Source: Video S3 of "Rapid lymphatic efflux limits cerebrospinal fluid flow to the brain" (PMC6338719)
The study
The authors infuse tracers into the cerebrospinal fluid (CSF) of mice and follow where they go, in awake and anaesthetised animals, including the paravascular spaces (spaces around blood vessels) of the brain.

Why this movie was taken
It is part of the in vivo imaging through the intact skull. A living mouse under ketamine/medetomidine received 2.5 µL of 200 µM P40D800, a near-infrared fluorescent tracer, into the right lateral ventricle; the opposite (left) cortical hemisphere is viewed with a fluorescence stereomicroscope. Single grey channel: brighter means more near-infrared signal, with some tissue autofluorescence. Labels name vessels: branches of the middle cerebral artery (MCA), the dorsal middle cerebral vein and the dorsal rostral cerebral vein. Filmed 60 min after infusion at 2.5 frames per s. Magnification varies and the field moves during the movie, so shifts in size or position need not be biological. No scale or clock is stated for this movie.

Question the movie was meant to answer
Where does the tracer signal lie relative to the vessels of the brain surface in the living mouse?

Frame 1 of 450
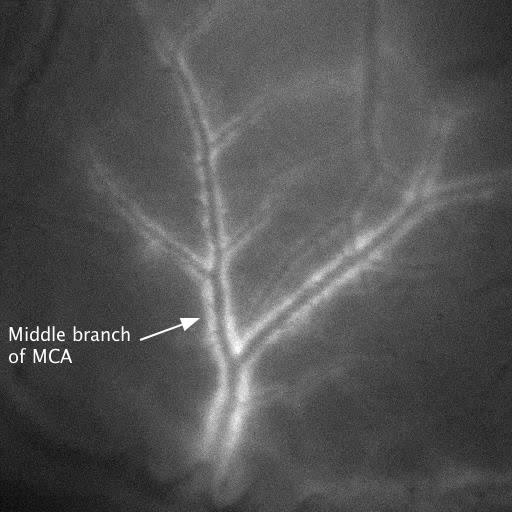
Cerebrospinal fluid (CSF) bathes the brain surface in the subarachnoid space, where pial arteries such as the middle cerebral artery (MCA) run before sending branches into the cortex. From other work, CSF is made largely by the choroid plexus, leaves the ventricles near the brainstem and spreads through the basal cisterns, from which the MCA climbs over the hemisphere. The experiment asks whether tracer placed in the right ventricle collects beside arteries, beside veins or diffusely over the cortex of the opposite side.

At 60 minutes the tracer has already reached the left hemisphere and lies alongside the MCA's middle branch. Paired bright bands flank a darker core and follow the artery through its forks into finer branches, as expected if tracer fills spaces beside the vessel while the blood inside holds comparatively little. The signal is strongest along the trunk and first fork and fades distally, which fits supply from the MCA's base, although vessel depth and calibre could also contribute. A dark, unlabelled vessel nearby, possibly a vein, has only faint edges. The cortex between the vessels is much dimmer, and some of that signal is autofluorescence. One frame cannot show flow direction, nor separate a paravascular sleeve from adjoining subarachnoid CSF.

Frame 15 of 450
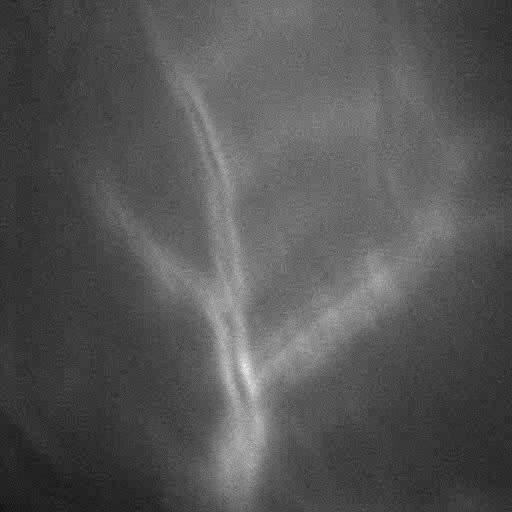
The tracer beside the MCA branches holds a steady distribution for about five seconds (at the recording rate). The paired bands keep the same width and relative brightness along the trunk and both sides of the fork, no front advances into the distal branches, and the cortex between them stays dim. An hour after infusion this is expected: P40D800, known from other work as a roughly 40 kDa polyethylene glycol conjugate, probably redistributes over minutes. Steady signal does not mean still CSF, because fluid moving through an evenly labelled space carries no visible landmark. Nor can 2.5 frames per second follow the heartbeat, which even when slowed by medetomidine is faster than that, so arterial wall pulsation cannot be judged here.

The final abrupt smearing is field movement, not tracer leaking from around the artery: stretches of vessel lying along the movement still show two bands and a dark core, while the branch crossing it blurs.

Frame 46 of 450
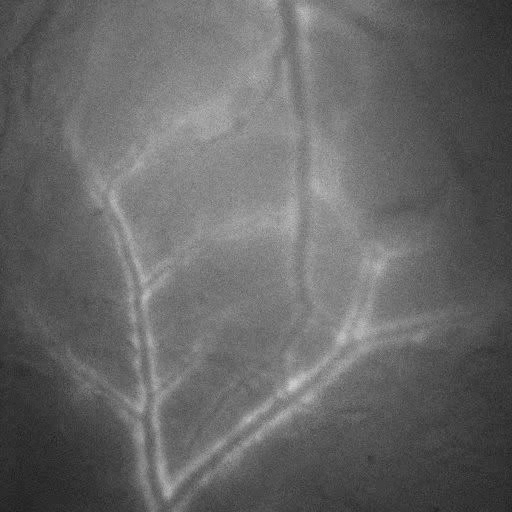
Tracer follows the arterial tree well beyond the first fork, while a neighbouring vessel, probably a vein, lacks a comparable sleeve. As the view shifts toward the periphery, both sister branches of the MCA regain the crisp bands and dark core they had before the brief movement blur, roughly 25-40% brighter than the cortex beside them. The thinner side branches farther out remain weaker and often hazy. The distal fading therefore persists in the new view; smaller sleeves, less tracer supply and focus on the curving surface could each contribute.

The probable vein, a long dark vessel between the arterial branches, has only faint, patchy edges. Its brightest flanking patches lie near the distal arterial twigs, so they may be CSF tracer associated with those arteries. Its darkness fits blood containing little tracer and absorbing light from below.

Signal is also strong at arterial forks, where CSF space may widen or neighbouring bands overlap. The pattern holds for about 12 seconds without an advancing front, so the newly visible branches were already labelled.

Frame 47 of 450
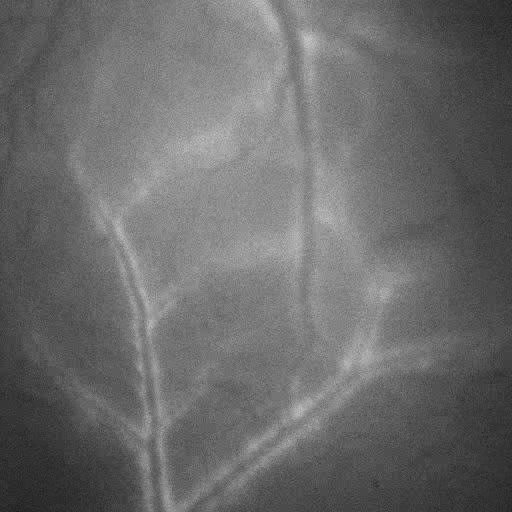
The tracer distribution around the arteries does not change over this 0.4-second step. The MCA branches, the probable vein and the bright spots at the forks all shift together, and the paired bands soften most where vessels run across the direction of movement. That is the whole field moving, not CSF redistributing or the arteries changing calibre.

The shift does bring more of the probable vein into view, and there my description of its edges as only faint and patchy needs qualifying. Where the vein curves, one side carries a fairly bright band, and a bright spot sits opposite, beside a side vessel. An arterial twig from the nearer MCA branch seems to approach this stretch, so the band may be tracer accompanying that twig, or CSF in the subarachnoid space next to the vein. Farther along, the vein's edges remain weak, unlike the continuous paired bands on the main arterial branches, so the arterial preference still holds, but not as an absolute exclusion of tracer from beside veins.

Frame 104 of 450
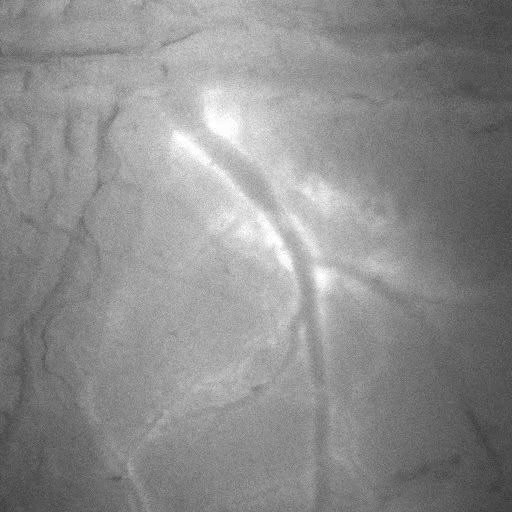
CSF tracer also collects beside a major vein, so the arterial preference I described does not hold over this whole surface. The dark vessel is now labelled the dorsal middle cerebral vein. As the view follows it, probably toward the midline where such veins drain into the dural sinus, weak edges give way to intense, uneven bands, with patches spreading beyond the wall and a bright spot where a tributary joins. The lumen stays dark, so tracer is concentrated outside the blood.

Farther from that end, sharper focus resolves the diffuse patches into fine paired bands crossing near the vein, supporting arterial twigs as their source. The brightest signal has no such obvious arterial path. It may be CSF pooled in a wider subarachnoid space around the vein, or tracer nearing an exit route; neither is proven.

Over the last eight seconds the pattern holds. The apparent brightening reflects newly viewed tissue and a brighter field, so filling along the vein is not shown.

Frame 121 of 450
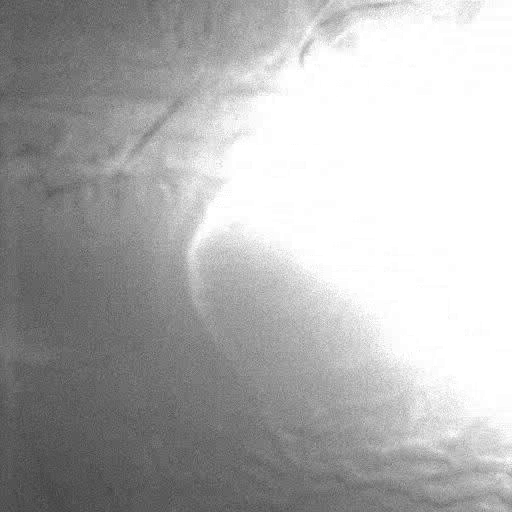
A far larger store of tracer lies farther caudally along the midline than anything seen beside the arteries or the dorsal middle cerebral vein, with a stretch of dim cortex between. Around the vein the distribution holds until the view sweeps away, and the vein and new signal then shift together. The seven-second brightening is therefore tissue entering view, not CSF surging in.

The new signal straddles the probable midline, and a narrow bright rim curves from it around a dimmer, rounded structure. Tracer probably fills the deep CSF space between the cerebral hemispheres and the midbrain and cerebellum; after other infusions into mouse CSF, tracer is retained in this transverse fissure (PMC7706057). The infusion track is a poor candidate, because the needle enters the right side near bregma in this laboratory's method (PMC5681558). In another mouse of this study, signal at the same caudal site rose steadily from 19 to 61 minutes while the diffuse glow farther rostrally faded, as expected for arriving CSF. Tracer spilled outside the skull is not excluded. Saturation hides any vessels inside, and scattered light probably enlarges its apparent extent.

A connected cistern could supply the perivenous tracer noted earlier, but the dim gap shows no continuous path.

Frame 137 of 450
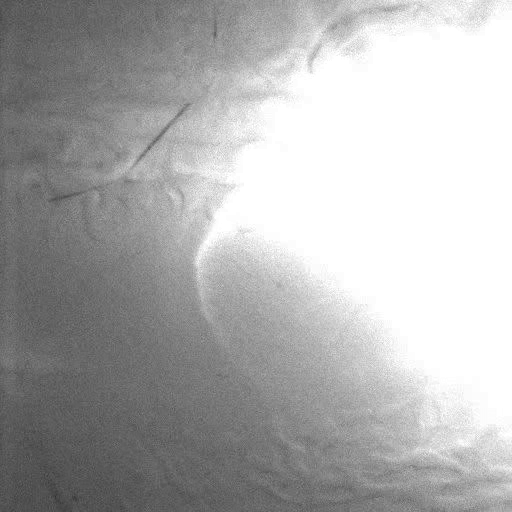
The tracer store near the probable midline stays in place over these roughly six seconds. Its saturated edge and the curved rim keep their position relative to the surrounding tissue, so CSF is not visibly spreading into the dim region beside it.

What changes is focal depth: the field blurs, then sharpens, and a broad dark streak resolves into a thin, straight line that ends abruptly. It neither branches nor tapers like a pial vein and has no paired tracer bands, so it is probably a hair or mark on the skull rather than a blood vessel. The wavy folds at the far margin look more like exposed soft tissue than cortex.

The rim sharpens at the same focus as these apparently superficial features, which weakens my earlier reading of it as part of the fluid-filled space; an edge of bone or tissue catching scattered light is at least as likely. The store's own depth remains hidden by saturation. A caudal cistern is still the likeliest source, with spilled tracer the main alternative.

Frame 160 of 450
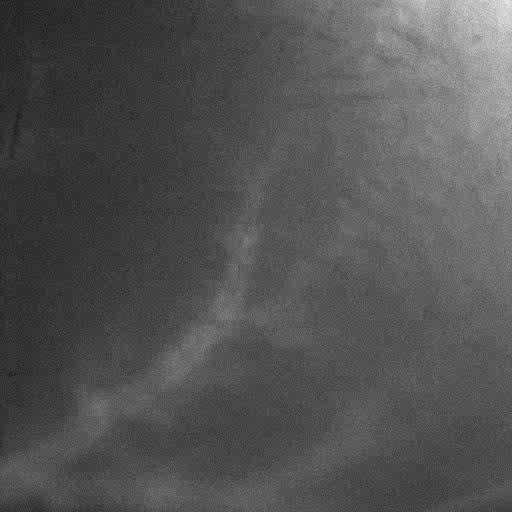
CSF tracer also follows a second course on the brain surface, away from the MCA branches seen so far. As the view leaves the midline store for more lateral cortex, a curved band emerges with bright spots along it, a faint offshoot near its bend and a second, dimmer arc beside it. It becomes clearer as the superficial folds blur, so it probably lies deeper, in the subarachnoid space under the skull. No dark core is resolved, so I cannot yet say whether the tracer accompanies an artery, such as a more caudal branch of the MCA, a vein or a CSF-filled groove. The band was already labelled when it came into view; its emergence over the last few seconds comes from movement, focus and less glare.

The store itself has a far margin, beyond which lies a coarse, granular surface, perhaps fur or exposed tissue. It is therefore bounded there, but its glare still hides its depth and source. The band fades toward it, and no tracer path between them is visible.

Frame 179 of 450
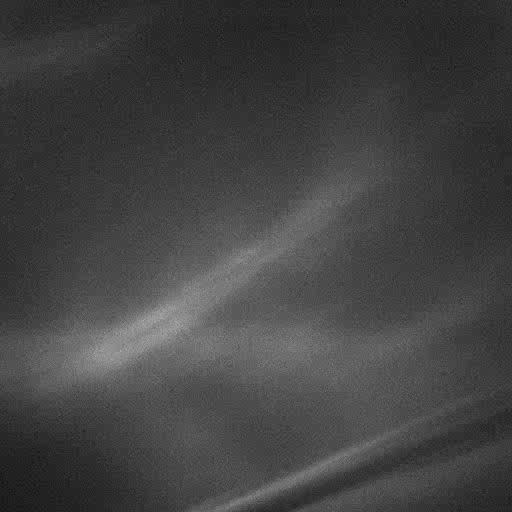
CSF tracer in this second course also surrounds a vessel rather than filling a plain groove. As focus sharpens, the curved band resolves into two narrow bright lines around a darker core, with short offshoots and bright spots where they leave, much like the labelled sleeves of the MCA branches. The dimmer arc I treated as separate meets the band at a fork, so the two probably belong to one vascular tree. Near-continuous paired bands favour an artery, perhaps another MCA branch, but the dorsal middle cerebral vein also had tracer beside it and veins fork too, so identity stays open.

Tracer thins along the vessel toward the midline store and is brighter near the fork, which fits supply from the fork side but could also reflect depth or calibre.

No filling front appears over these eight seconds. The final broad smear, running mostly along the vessel, is abrupt field movement and defocus, not tracer spreading out of the sleeve.

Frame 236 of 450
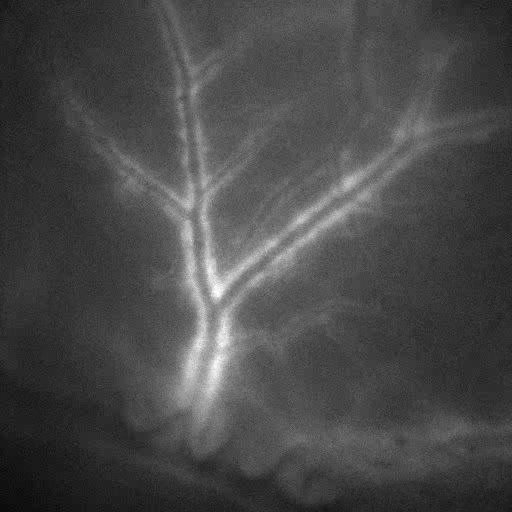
CSF tracer surrounds a second arm of the MCA: the label names the curved vessel as its caudal branch, so this second course belongs to the same arterial supply. Its two bands, with bright spots where side branches leave, match the pattern on the middle branch. A long, straight dark line with bright edges lies lateral to it but gives off no branches, so it is probably a hair or tissue edge rather than a sleeved vessel.

As the view moves on, an arterial trunk, probably the middle branch seen earlier, emerges from beneath lobed soft tissue, and the caudal branch runs back along that same margin. The trunk's bands are broadest and brightest near the margin and in the first fork, then thin into each daughter branch. This again fits CSF tracer arriving from the MCA's base, though the deeper connection is hidden. A dark vessel between distal branches, perhaps a vein, has only weak edges.

Once focus settles, the sleeves shift together for about eight seconds without a filling front, so this gradient was already in place.

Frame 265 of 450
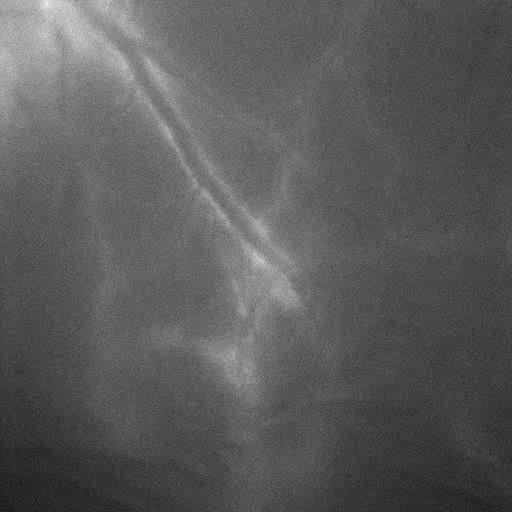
CSF tracer also lies along a vessel rostral to the MCA tree, inferred from the view moving away from the caudal branch. This is probably the dorsal rostral cerebral vein, though no label confirms it yet. Its dark core is long and straight, with thin, weak edges on both sides, unlike the broad, bright sleeves of the repeatedly forking MCA. A fine vessel approaches it at a sharp angle near its medial end. At its lateral end, tracer forms wedge-shaped patches where smaller vessels appear to converge. CSF may pool there in wider subarachnoid pockets between joining tributaries, much as it did beside the dorsal middle cerebral vein.

At the vein's other end the signal becomes broad and bright. Veins here are known to drain toward the rostral rhinal veins and sagittal sinus beside the olfactory bulb (PMC4466257), where mouse CSF tracer also collects in the olfactofrontal cistern (PMC7706057). This may be that pool, but scattered light could enlarge it, and tracer flow toward it is not shown.

Over about 12 seconds the MCA sleeves keep their pattern until they leave view. The wedges soften and sharpen with focus, without tracer visibly filling or draining.

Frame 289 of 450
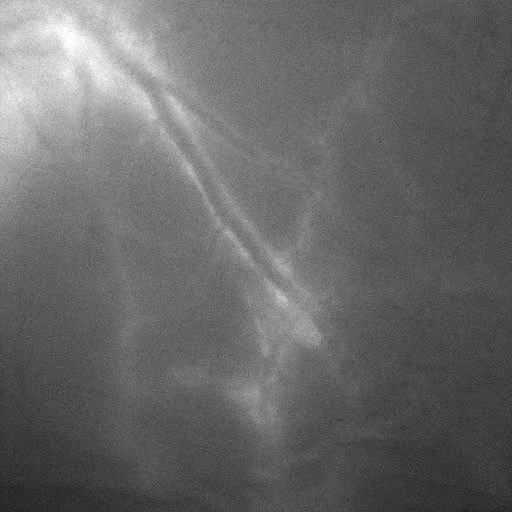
The label confirms the dorsal rostral cerebral vein, so CSF tracer accompanies a second named vein in this living mouse, outside a lumen that stays dark. As the view shifts toward the vein's bright end, the thin, dark-cored vessel meeting it at a sharp angle becomes clearer. It is probably a tributary, though its fine paired edges would also suit a small artery running up to the vein. Tracer forms a bright wedge in the angle between them, like the patches at the lateral end; CSF probably occupies the wider subarachnoid pocket where converging vessels hold the membranes apart.

More of the rostral bright region is now in view, and dark streaks cross it, perhaps small veins shadowing tracer beneath or around them. That favours a real CSF pool, such as the olfactofrontal cistern, over scattered light alone, though its depth is unknown.

Over nearly ten seconds the bands and wedges move together and soften only with focus. The larger bright area is newly viewed tissue, so neither filling nor drainage along the vein is shown.

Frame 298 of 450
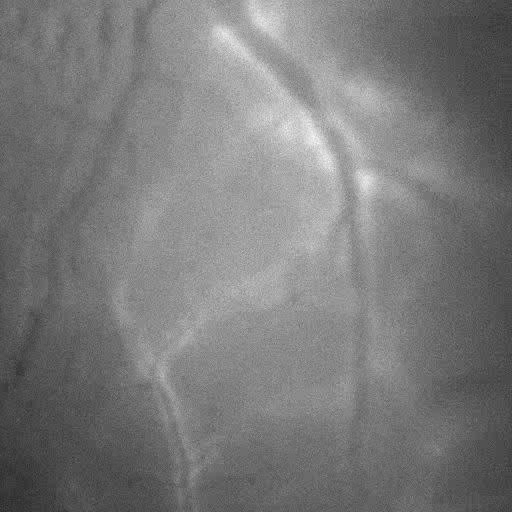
CSF tracer does not mark every dark vessel on this hemisphere equally. As the view jumps away from the dorsal rostral cerebral vein, whose lateral wedge is briefly still visible, a stretch appears in which a dark branching line and finer streaks have no bright sleeve. They may be vessels in the dura or skull, above the CSF, or a skull suture, so they need not be pial veins lacking tracer.

Beyond them lies a curved vein, probably the dorsal middle cerebral vein seen earlier. Tracer again gathers unevenly along its bend and in the angle where a tributary joins, while its straighter stretch has weak edges. Beside it, a paired-band arterial sleeve, probably a distal MCA twig, forks, and one arm reaches toward the vein as a broad haze that this focus does not resolve. This supports arterial twigs contributing to tracer near the vein, although overlap in projection could look the same.

Once the view settles, the pattern holds for about one second; no transfer from artery to vein is shown.

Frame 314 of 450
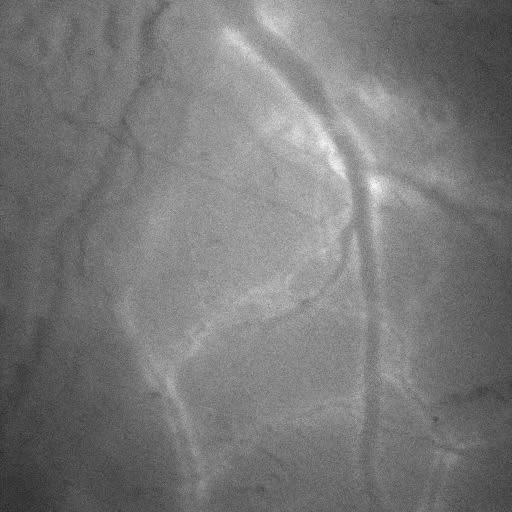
CSF tracer follows fine arterial twigs right up to the probable dorsal middle cerebral vein, while a venous tributary beside one twig has a much weaker edge. As focus sharpens, the twig's hazy arm resolves into narrow, beaded bands, and a separate dark tributary runs next to it into the vein. The haze was therefore defocus over two neighbouring vessels, not a widened tracer space. Tracer occupies the narrow angle where the tributary joins. Other fine paired bands lie across the vein, so twigs probably pass over or under it and could contribute to perivenous tracer, though no transfer is seen.

The unsleeved dark line resolves into thin, winding strands, several side by side, and a finer one crosses the cortex toward the vein. They sharpen at a different focus from the distal MCA sleeve, which fits vessels in the dura or skull. A suture would lie at the same superficial level, so a suture with vessels running along it remains possible.

The bright patches along the bend hold their places for six seconds, so the extra detail comes from focus, not filling.

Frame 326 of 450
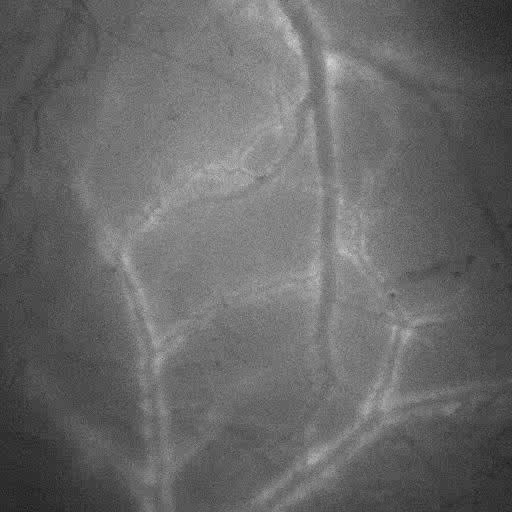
Tracer in the CSF now outlines two arterial branches, probably distal MCA branches, converging on one territory with the probable dorsal middle cerebral vein between them. Each carries continuous paired bands through its forks, whereas the vein's straight stretch has only thin edges and fades as it narrows toward its peripheral end. The sleeve difference is thus visible between neighbouring vessels in the same field, although focus varies somewhat.

Twigs from both arteries reach the vein. As focus sharpens, one twig divides into a fine, beaded loop beside the venous tributary, and faint bright lines cross the vein's dark lumen. Blood would absorb light from below, so at least one labelled twig probably passes over the vein, narrowing my earlier "over or under". Some apparently perivenous tracer may therefore belong to crossing arterial sleeves.

The bright wedge at the tributary junction stays put for about five seconds. The extra branches come from movement and focus, not new filling, and no artery-to-vein transfer is visible.

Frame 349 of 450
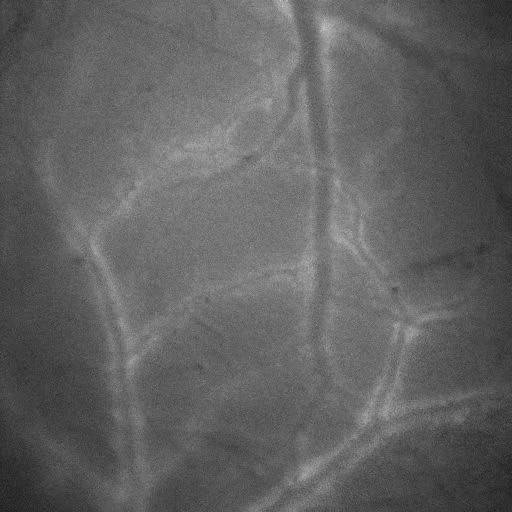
The tracer-filled spaces around both arteries keep their layout over these nine seconds. On the artery whose twigs run to the vein, the paired bands merge into haze, then separate again around the same dark core. Such a reversal means defocus, not emptying and refilling. The arteries and vein also sit farther apart, with distances along the vein enlarged similarly, so this is magnification rather than vessel dilation.

The sharper view shows how far the sleeves extend. On either side of the probable dorsal middle cerebral vein, a twig keeps its bands and dark core almost to the venous wall, ending in a bright patch there. These could be penetrating twigs, or arteries joining across the vein; no continuous path settles it. A third faint line still crosses the lumen, supporting passage over the vein.

The vein's peripheral end now looks forked into fine, weakly edged tributaries, so its fading partly reflects smaller calibre. Bright patches beside it stay put, with no transfer visible.

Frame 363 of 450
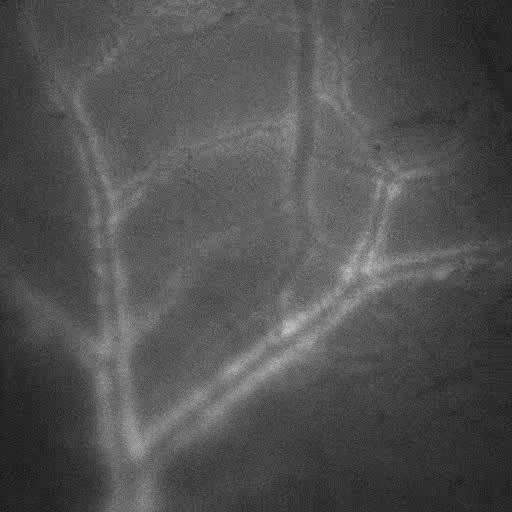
The tracer-filled spaces around the two arteries flanking the vein belong to one arterial tree. As the view moves toward the arteries' base, both sleeves run into a shared fork and a broad trunk, probably the MCA's middle branch. The twigs approaching the probable dorsal middle cerebral vein from either side are therefore offshoots of sister branches. If they do join across the vein, they would form a loop within this one tree.

The paired bands are broad and continuous close to the fork and finer in the twigs, as expected if tracer enters from the MCA's base, although larger arteries may simply have wider spaces. Two hazy side branches join one sister branch, and the trunk also blurs, probably because they lie at a different depth on the curving hemisphere.

A fine tributary of the vein runs toward the other sister branch, near its brightest spot, which may be overlapping sleeves or a CSF pocket. Over about six seconds that spot stays put and no filling front appears.

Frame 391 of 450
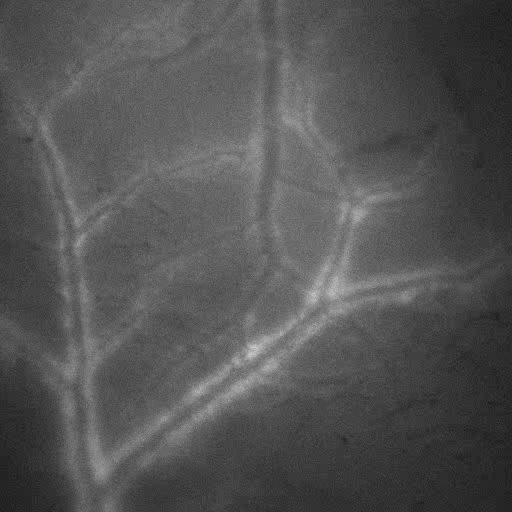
Tracer-filled sleeves continue into finer MCA side branches than the last view showed. As focus sharpens, the hazy side branch between the two sister arteries resolves into faint, narrow paired bands around a dark core, running toward the vein's peripheral end. The branch on the artery's other side narrows too, supporting my view that depth, not a wider tracer space, made them look broad.

A thin dark vessel now stands out between the probable dorsal middle cerebral vein and the fork of the opposite sister branch. It has little visible edging, although labelled twigs nearby have clear bands. It is probably a small venous tributary, so the arterial preference seems to extend to fine vessels, but a very thin sleeve could escape detection.

The bright spot where the vein's other tributary nears the artery keeps its place for about 11 seconds. The new detail came with focus, so neither filling nor artery-to-vein transfer is shown.

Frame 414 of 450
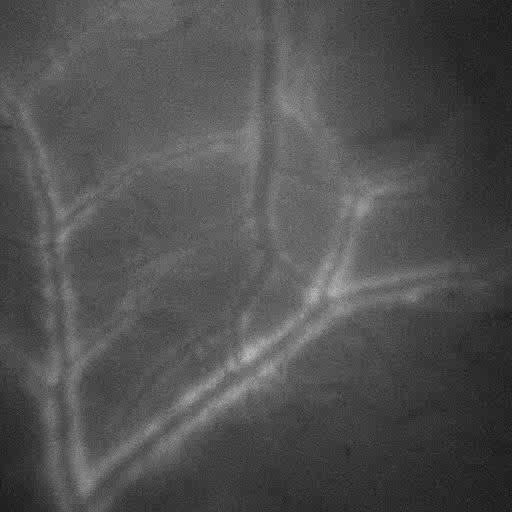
The CSF tracer distribution around the MCA branches does not visibly change over these nine seconds. The arteries, the probable dorsal middle cerebral vein and the bright spot where its tributary nears one artery keep their arrangement. Everything enlarges together by about 8% as magnification changes at the start, so the sleeves neither widen on their own nor advance into new branches. At an hour, the labelled spaces may be near a slow balance of tracer supply and loss, or still filling too gradually to see here; in another mouse of this study the distal sleeves were still strengthening slowly as the hour approached.

Only toward the end do the distal twigs and the sleeve around the far fork blur, while both sister branches keep their paired bands near the trunk. That fits focus moving deeper on the curving hemisphere, not tracer leaving the twigs.

The thin dark vessel between vein and fork fades without leaving a bright haze, whereas the defocused arterial twigs still do. This modestly supports its having little tracer beside it. However, the fine, probably dural or skull vessels fade at the same time, so it may lie above the CSF rather than being the venous tributary I suggested.

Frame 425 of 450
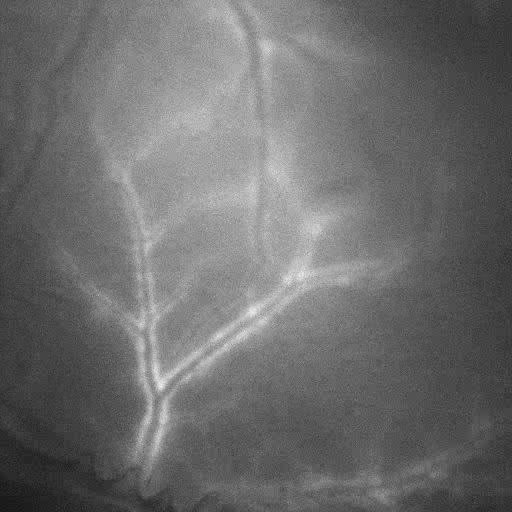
The tracer-filled sleeves now appear as one continuous system, from the trunk of the probable MCA middle branch, through its fork, to the twigs near the dorsal middle cerebral vein. Over about four seconds the magnification falls and the trunk comes into view where it emerges from beneath lobed soft tissue, as seen earlier, so its narrower sleeve is not arterial constriction. The bands, cores and intervening cortex all brighten together, which fits the lower magnification and shifting view better than new tracer arriving.

The trunk and first fork have the sharpest paired bands, while the twigs and the tissue around the vein turn hazy. Because focus now favours the trunk, this gradient cannot by itself show supply from the MCA's base.

Caudal to the trunk, along the same soft-tissue margin, lies an uneven bright band, probably the caudal branch's sleeve, though a tissue edge catching scattered light remains possible. Rostrally, a long dark line without clear sleeves may be the probable dural or skull vessel seen earlier, or a suture.

